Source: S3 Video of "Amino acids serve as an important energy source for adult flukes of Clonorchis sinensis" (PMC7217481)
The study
Adult C. sinensis live in bile ducts, where oxygen and glucose are low. The authors collect adult flukes from the bile ducts of rats 8 weeks after infection and keep them in culture in media with different nutrients, with or without MB05032, an inhibitor of fructose-1,6-bisphosphatase (an enzyme of gluconeogenesis, the making of new glucose). They follow enzyme expression and activity, glucose and glycogen levels, viability and survival.

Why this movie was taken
It is one of eight movies recording the form and movement of flukes in four culture solutions, each with and without the inhibitor. This one shows untreated flukes in low glucose DMEM (5.6 mM glucose) on day 5 of culture at 37°C and 5% CO2. It is a single view through a stereoscopic dissecting microscope; matching still images are given as × 32. No fluorescent marker or stain is mentioned. The frame interval is not stated, and the frames have no clock or scale bar.

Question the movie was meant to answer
What body shape and what movement, if any, do untreated adult flukes show after 5 days in this medium?

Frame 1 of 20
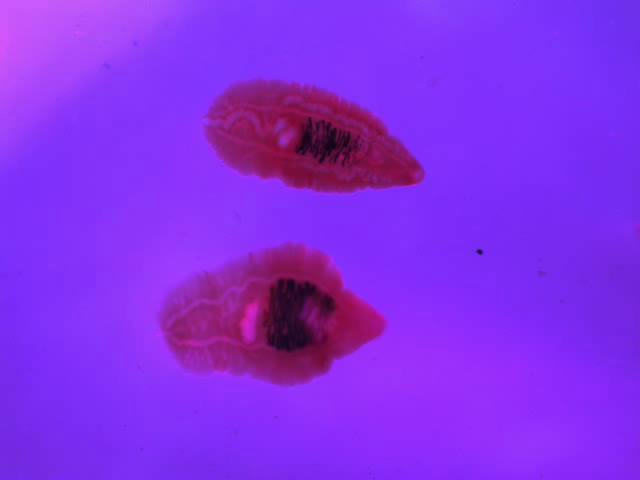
Two adult *Clonorchis sinensis* lie in low glucose medium, each a flat hermaphrodite whose body wall is both its motor and part of its feeding surface. Circular, longitudinal and diagonal muscles beneath a syncytial tegument normally stretch and shorten the worm, while suckers anchor it in the bile duct. From other work, flukes absorb glucose through tegument and gut, store it as glycogen, and ferment much of it when oxygen is scarce. Gluconeogenesis could help maintain that supply; these untreated worms provide the comparison for blocking it, with movement as a visible readout of muscle function.

Both bodies remain intact after five days, with a tapered front end and rounded rear. Egg-filled uterine coils stand out mid-body because tanned eggshells absorb light; just behind them, a pale organ is probably the seminal receptacle, perhaps with the ovary. Paired pale tubes toward the rear are probably the intestinal ceca, and a curved midline tube in the slimmer fluke fits the excretory bladder. The other fluke is short and broad, with a pinched front cone, scalloped margins and compressed uterine loops, suggesting longitudinal contraction. One frame cannot separate an active contraction from a fixed, slack or damaged shape.

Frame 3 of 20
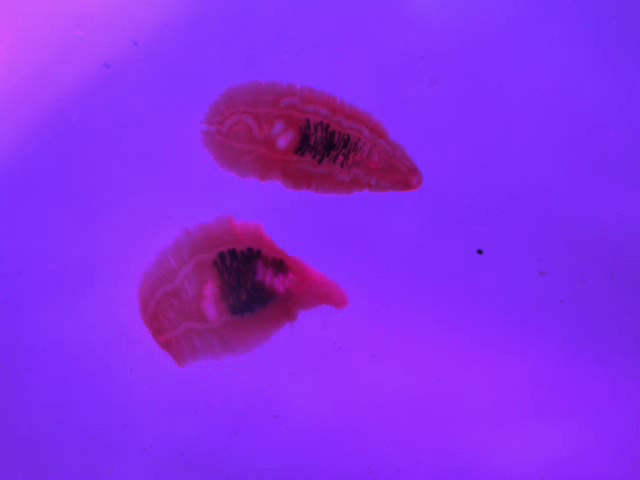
The broad fluke is alive and working its muscles, which settles the earlier doubt: its shape is not fixed or slack. Its front cone first shortens into a blunt lobe bent to one side, then extends again as a narrow snout curved the other way. One-sided longitudinal contraction probably makes the bend. Circular muscle squeezing the nearly incompressible parenchyma would then lengthen the cone, as in other flatworms.

The rear joins in later. Its rounded end becomes a straight, oblique edge with a sharp corner, and the paired ceca no longer converge there, so the tip has probably contracted or folded under. The whole body also shifts backward by about a fifth of its length and turns slightly, while the uterine coils tilt with it. Without clear sucker attachment, this looks more like writhing than crawling.

The slim fluke keeps almost the same form; its slight shift could be passive. A rounded margin of similar tone bulges into the edge of the view and is gone again by the end, while debris stays put, so a third fluke is probably moving there too. At least one worm therefore still fuels contraction on day 5, though movement cannot reveal whether medium glucose, glycogen or gluconeogenesis supplies the ATP.

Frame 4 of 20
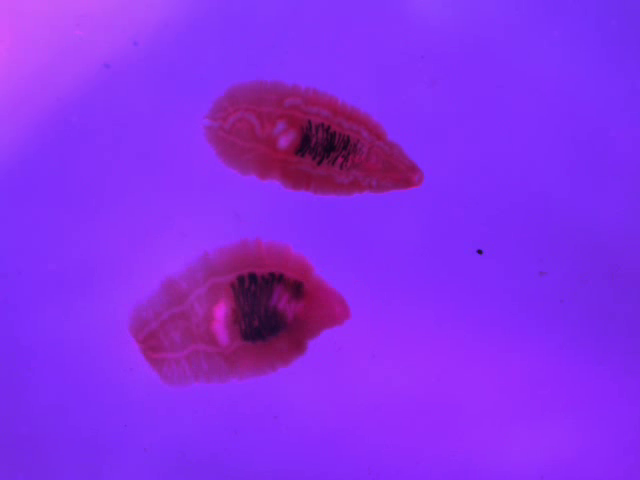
The broad fluke now works its two ends in opposite directions: the front cone retracts from a narrow, curved snout into a short, broad point, while the trunk behind it lengthens and narrows somewhat. Longitudinal muscle probably shortens the cone as the trunk's longitudinal muscle relaxes and its circular muscle squeezes. Parenchyma displaced from the cone may also help fill the trunk.

The rear recovers much of its tapered form. Its sharp corner opens out and the two ceca again run toward the tip, so the earlier oblique edge was a reversible contraction or fold rather than tissue loss. The uterine coils swing upright and move with the trunk, carried by the body wall; this does not show the uterus contracting by itself.

Because the front tip barely advances, this still looks like a change of posture rather than crawling. The slim fluke changes little, with at most a slight reshaping of its head end, so its activity remains uncertain.

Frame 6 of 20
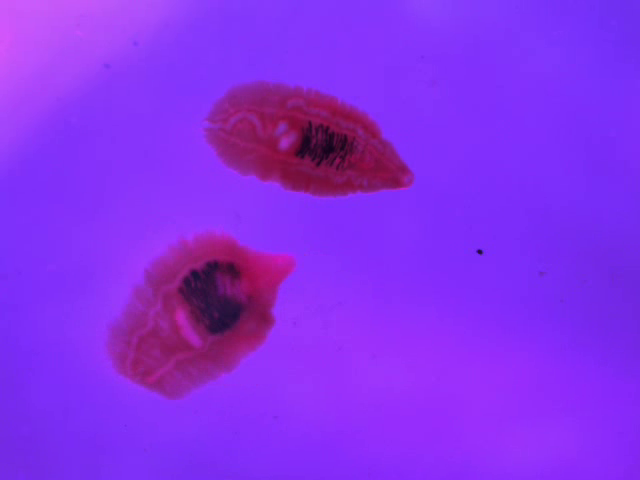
The broad fluke completes another extend-and-shorten cycle. Its blunt front cone first lengthens into a narrow snout bent toward the slim fluke, while the trunk stretches and the ceca converge at the rear. Circular muscle probably drives this reach, with stronger longitudinal contraction on one side steering it. The body then shortens, and the snout becomes a stubbier cone. One cecum buckles into a wavy line, as expected of a slack tube in a shortened body wall, although its own muscle could contribute. The rear turns blunt again and the ceca diverge, repeating the earlier reversible posture.

The front is drawn back farther than the rear moves, so the reach gains no ground, probably because the front sucker has no firm hold.

The slim fluke now looks active too: its front end retracts slightly and narrows behind the head while its rear stays in place. Passive drift would move both ends together, so local muscle contraction is more likely.

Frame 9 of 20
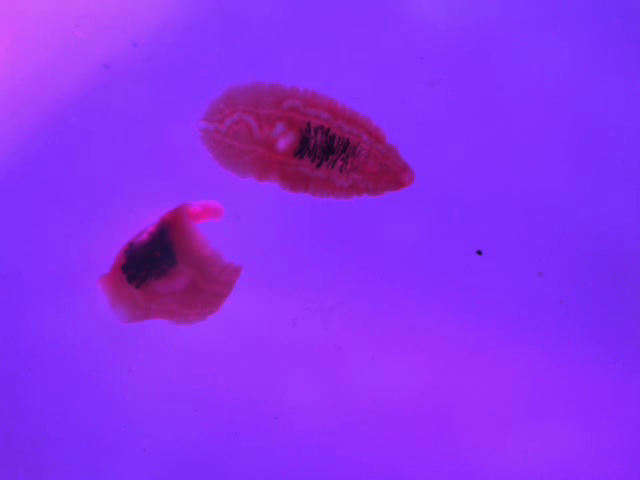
The broad fluke first lengthens slowly, then throws itself into a deep curl. At first its rear extends into a longer, tapered trunk and the wavy cecum straightens, supporting the idea that it had gone slack in a shortened body wall. The front cone advances little, so circular muscle is probably lengthening the trunk mainly backward.

By the next frame the whole body has shifted and its outline has shrunk to about half its area, far too abruptly for tissue loss. Straight, angular edges replace the rounded rear, the ceca can hardly be traced, and the pale organ behind the uterus shows only faintly. The uterus lies against one edge, and the snout is a thin, hooked finger. The worm has probably folded or rolled out of the plane, through stronger longitudinal contraction on one face or side, with circular muscle narrowing the snout. Which face leads is unclear.

The slim fluke's front reaches out slightly and draws back, and the narrowing behind its head fills out. This small, local reshaping strengthens the case that it too is contracting, only much more weakly.

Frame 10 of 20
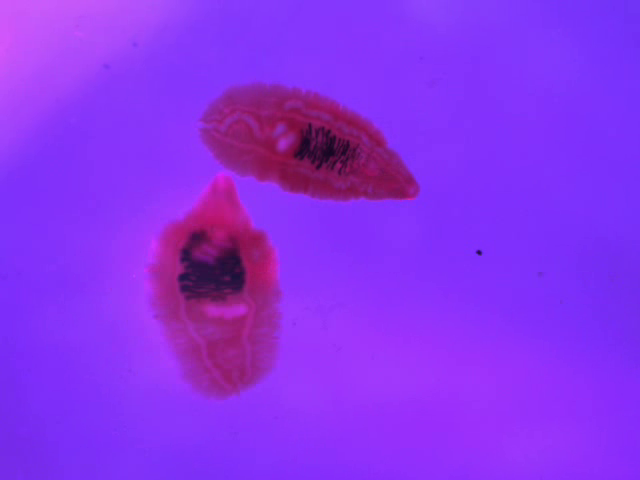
The broad fluke unrolls from its curl and lies flat again, but facing a new way: its front now points toward its neighbour, turned about 50° from its heading before the curl. Its full outline returns, the two ceca can be followed to the rear, and the uterine loops sit centrally as stacked transverse coils, confirming that the shrinkage was a fold rather than tissue loss. Longitudinal muscle on the curled face probably relaxes while the opposite face contracts, with dorsoventral fibres flattening the trunk. Elastic recoil of the tegument and parenchyma could help, and the frames cannot separate the two. An unequal uncurling, with one side lengthening first, could swing the body round, though the turn itself falls between frames.

The hooked snout becomes a straight, broad-based cone, so its sideways bend has relaxed. Strong shoulders remain where it joins the trunk, suggesting that local contraction or folding persists there. The tip ends just short of the slim fluke's flank, but nothing shows that it is seeking contact.

The slim fluke's front lengthens, narrows and bends slightly while its rear stays in place. This repeats its earlier reach more clearly, favouring weak muscle activity over drift.

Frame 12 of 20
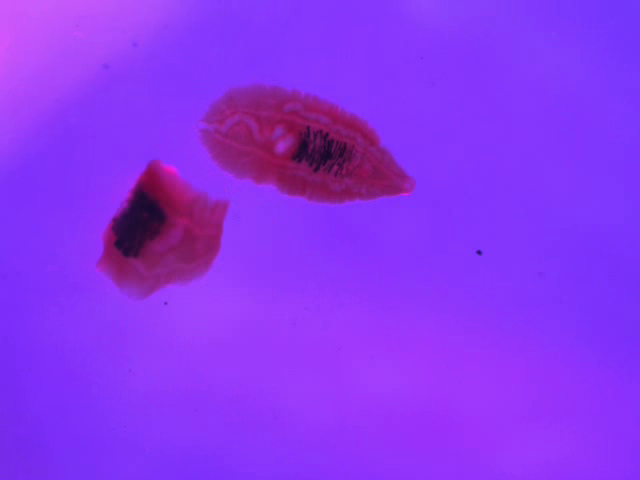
The broad fluke holds its flattened posture briefly, its cone only broadening a little at the base, then crumples into a second whole-body fold. Its outline becomes short and angular, its area drops to little more than half, and the worm swings away from its neighbour's flank as its rear is drawn far forward. The uterus now lies against one edge as a dense block whose loops can hardly be told apart, so they are probably pressed together or seen obliquely through a tilted body. The pale organ behind the uterus shows faintly, as in the first curl, but part of a cecum can now be followed too, bent sideways with the trunk, which suggests a twist or partial fold.

The posture closely repeats the first curl: uterus at the margin, snout reduced, rear cut off by straight edges. Strong longitudinal contraction on one side or face, with diagonal muscle adding torsion, would explain this. Bending the whole trunk in one act probably takes coordination by the longitudinal nerve cords, so on day 5 the worm still repeats forceful contractions after relaxing.

The slim fluke's front narrows, retracts slightly and bends while its rear stays put, again a weak local contraction.

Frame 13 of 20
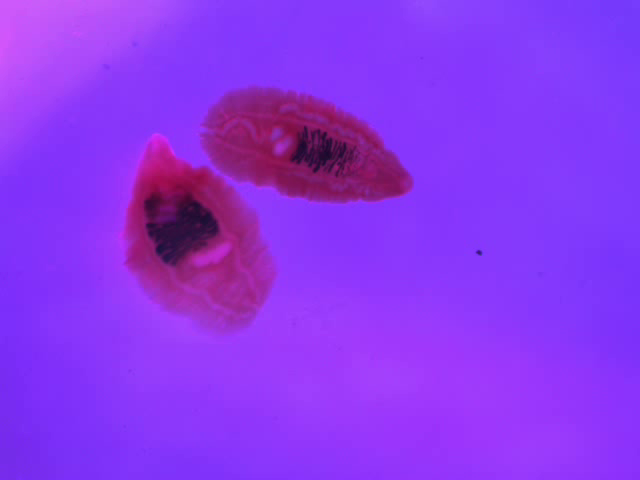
The broad fluke opens out of its second fold, regaining a tapered cone, a rounded trunk and a rear where both ceca can be traced again. Muscle on the folded side probably relaxes while circular and dorsoventral fibres lengthen and flatten the body, with elastic recoil possibly helping. As after the first curl, it reopens facing a new way, turned about 30° further in the same direction, and its flank now almost touches its neighbour's. The uterus changes from a dense block into separate loops and the pale organ behind it lies crosswise again, so crowding and tilt, not damage, had hidden them.

Recovery is incomplete: the uterus still sits nearer one margin, and one cecum remains wavy, suggesting residual roll and shortening. The pale, faintly striped patch among the front uterine loops, present whenever this worm has lain flat, is back. It may be the ventral sucker, but its stripes run parallel to the coils and no rim shows, so egg-poor uterine loops or the coiled seminal vesicle fit at least as well. A second fold and release shows that the muscles can still relax as well as contract, unlike a worm locked in contracture.

The slim fluke's head end becomes blunter and fuller while its rear stays put, another small local adjustment.

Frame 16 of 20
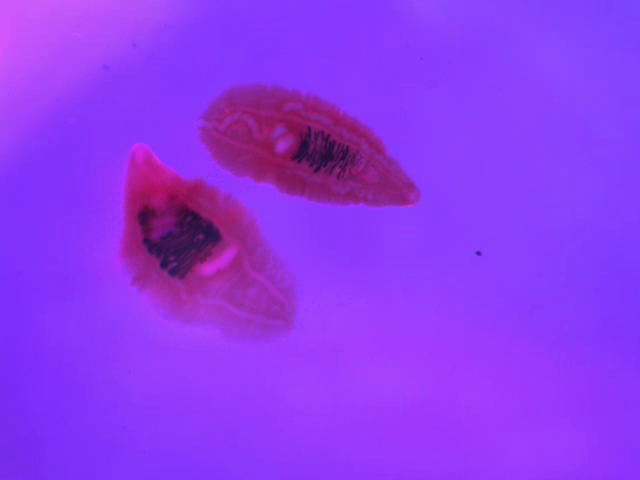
The broad fluke makes another reach, then pulls back and bends its trunk. The rounded cone first lengthens, then thins into a long, slightly bent snout while the rear moves little, so circular muscle is probably driving this extension forward. Both ceca straighten and converge as the trunk stretches, releasing the residual shortening left by the fold.

The snout then shortens abruptly into a stubby cone, and the trunk turns as its rear swings toward the slim fluke's side. One cecum kinks sharply and the pale organ behind the uterus tilts, suggesting stronger longitudinal contraction on one side. The tip ends slightly behind its starting point, so the stroke again gains no ground. The pale patch among the front uterine loops persists through these postures, which favours a fixed structure over a chance gap, but does not decide between the ventral sucker and pale coiled ducts.

The slim fluke's blunt head extends into a point and stays extended. Its rear end first shifts forward a little, while the two worms' margins nearly touch, then settles back. A push from its neighbour or its own hindbody contraction could do this; the head's extension outlasts it, so the reach itself is probably muscular. A pale spot at the tip is probably the oral sucker.

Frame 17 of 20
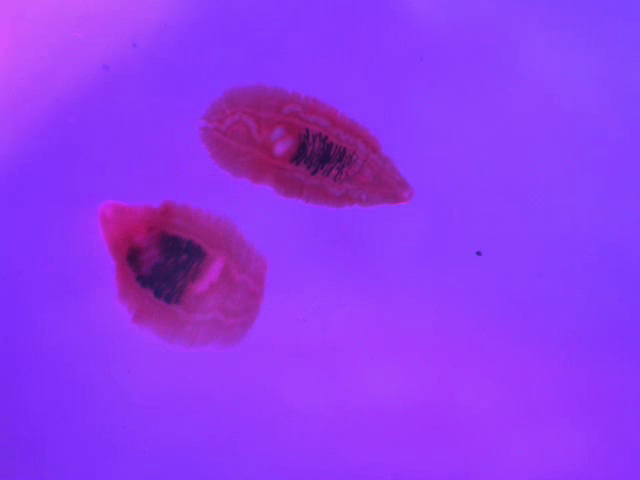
The broad fluke shortens from both ends at once and turns its front cone away from its neighbour. The snout tip draws back and swings aside while the rear pulls forward, so longitudinal muscle is probably contracting along most of the trunk, more strongly on the side toward which the cone bends. The trunk does not widen enough to match the lost length, so the worm has probably thickened or tucked its rear under.

The rear supports this: its corner becomes a straight, blunt edge and the ceca no longer converge there, with one wavy again. This repeats the reversible posture seen early in the movie. The uterine loops pack into a denser block, and the pale patch among them dims. Crowding or tilt would dim a ventral sucker or pale coiled ducts alike, so the fading does not separate them.

The slim fluke's extended tip retracts slightly while its rear stays still, ending its held reach.

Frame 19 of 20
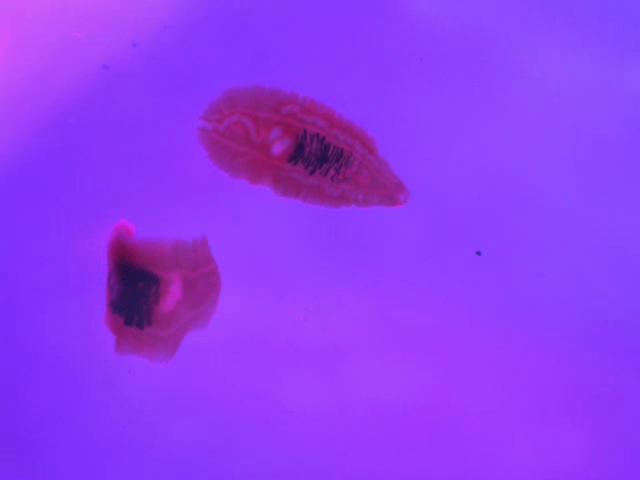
The broad fluke briefly lengthens, then throws itself into a third whole-body fold. Its rear first rounds out and the ceca turn back toward the tip, again showing that the blunt rear was reversible, while the cone narrows at its base. The front margin beside the cone thickens into a bright rim, probably body wall lifting out of plane where the fold begins.

The body then becomes short and angular as it moves away from its neighbour. The cone shrinks to a small nub and the uterus lies dense against a nearly straight front edge, so the forebody has probably bent over or under the trunk. Longitudinal contraction on one face would do this, and the squared side margins suggest the edges fold too.

The pale patch in the uterus reappears during lengthening and fades with folding, so crowding or tilt probably hides it, whether it is ventral sucker or pale coiled duct.

The slim fluke's tip extends slightly, then retracts and blunts, still only weakly active.

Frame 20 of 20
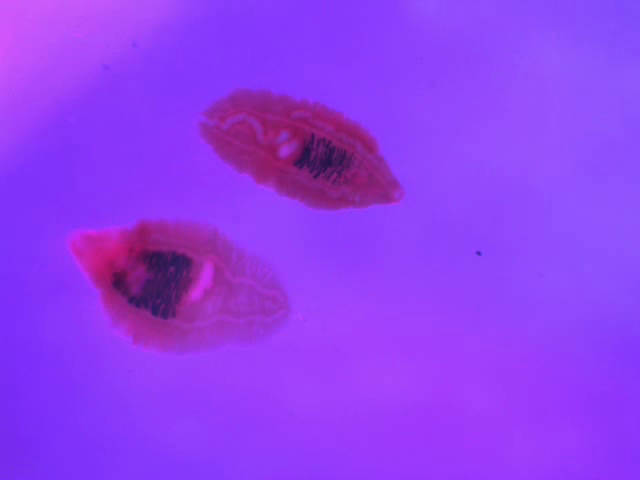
The broad fluke releases its third fold, so its muscles can still relax after each forceful contraction on day 5. The trunk lengthens rearward into a rounded, tapering leaf, and the nub opens into a broad cone pointing away from its neighbour. Longitudinal muscle on the folded face probably relaxes while circular and dorsoventral fibres lengthen and flatten the body, perhaps with elastic recoil. Again it reopens turned the same way, by about 15°, so it now faces almost opposite to its starting direction. Both ceca again converge at the rear, but their waviness suggests some residual shortening. The uterine loops separate and the pale patch returns among them, so it is a lasting part of this worm's anatomy, though it still shows no sucker-like rim. The cone is also indistinct, so it may still be tilted out of plane.

In the slim fluke, the tip draws back while the uterus and pale organs slide forward and the rear barely moves. Forebody shortening with slight hindbody stretch fits weak muscle activity better than drift. Both untreated worms therefore appear active, though unequally, but movement alone cannot identify their fuel.

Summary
Each fluke moves by working muscle layers against a nearly incompressible parenchyma: longitudinal fibres shorten or bend the body, circular and dorsoventral fibres probably lengthen and flatten it, and tegument and gut tubes follow. The frame interval is unknown, so times are frame numbers.

From frames 1 to 6, the broad fluke repeatedly extended and retracted its front cone and reversibly blunted its rear, slipping backward as it did so. It made three whole-body folds, by frames 9, 12 and 19, each cutting its visible area to little over half, and released them by frames 10, 13 and 20. Between folds it reached forward again (frame 15), pulled back (frame 16), then shortened from both ends (frame 17). The cecum buckled and straightened and the uterine loops crowded and separated as the body changed, with no tissue loss. Individual strokes gained no ground, yet by frame 20 the worm had shifted by about half its length and turned about 160°, always in the same direction.

The slim fluke kept an open leaf shape. Its forebody made small extensions, retractions and bends while its rear stayed nearly still, apart from a small, brief shift in frame 14 when the two worms almost touched.

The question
After five days, both untreated flukes are intact, leaf-shaped worms with a tapered front, rounded rear and egg-filled uterus, and both appear to move. The broad one clearly does: it reaches (frames 5 and 15), folds (9, 12 and 19) and reopens (10, 13 and 20), mostly writhing in place rather than crawling. The slim one moves weakly, mainly at its front (frames 10, 16 and 20). A third fluke probably moves at the edge of the view in frames 1 and 2.

The movie answers the question clearly for these two worms, but only partly for the treatment group. It has no time scale and no day 0 view, and it cannot show which fuel powers the contractions. In the companion movie of inhibitor-treated flukes in this medium, worms also still lengthen and shorten, one changing from about 2.9 to 1.3 times as long as wide, so movement alone does not cleanly separate the treatments.

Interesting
1. The flukes share one medium but differ greatly in activity. This could reflect glycogen reserve, age, injury or alternating rest and activity. I am confident in the difference, not the cause. Longer tracking followed by single-worm glycogen and ATP assays would test it.

2. The broad fluke nearly reverses its heading with no clear sucker attachment. The three folds account for about 95° of the 160° or so, turning it about 50°, 30° and 15°. Folding may be a way to turn, or unanchored writhing that a narrow bile duct would normally constrain. *C. sinensis* is said to move by strong hold of both suckers and extension of the forebody (PMC3894193), which would explain why reaches without a hold gain no ground. The turn is certain, its function a guess. Filming worms in duct-sized tubes with grippable walls, and from the side, would separate these.

3. The slim fluke shows a curved, pale midline tube, probably the excretory bladder, throughout; none is clear in the broad fluke. Bladder filling might differ, perhaps with fluid balance, but viewing face or body thickness could hide it. My confidence is low. Imaging both faces of each worm and following a fluorescent excretory tracer in media of different osmolarity would help.

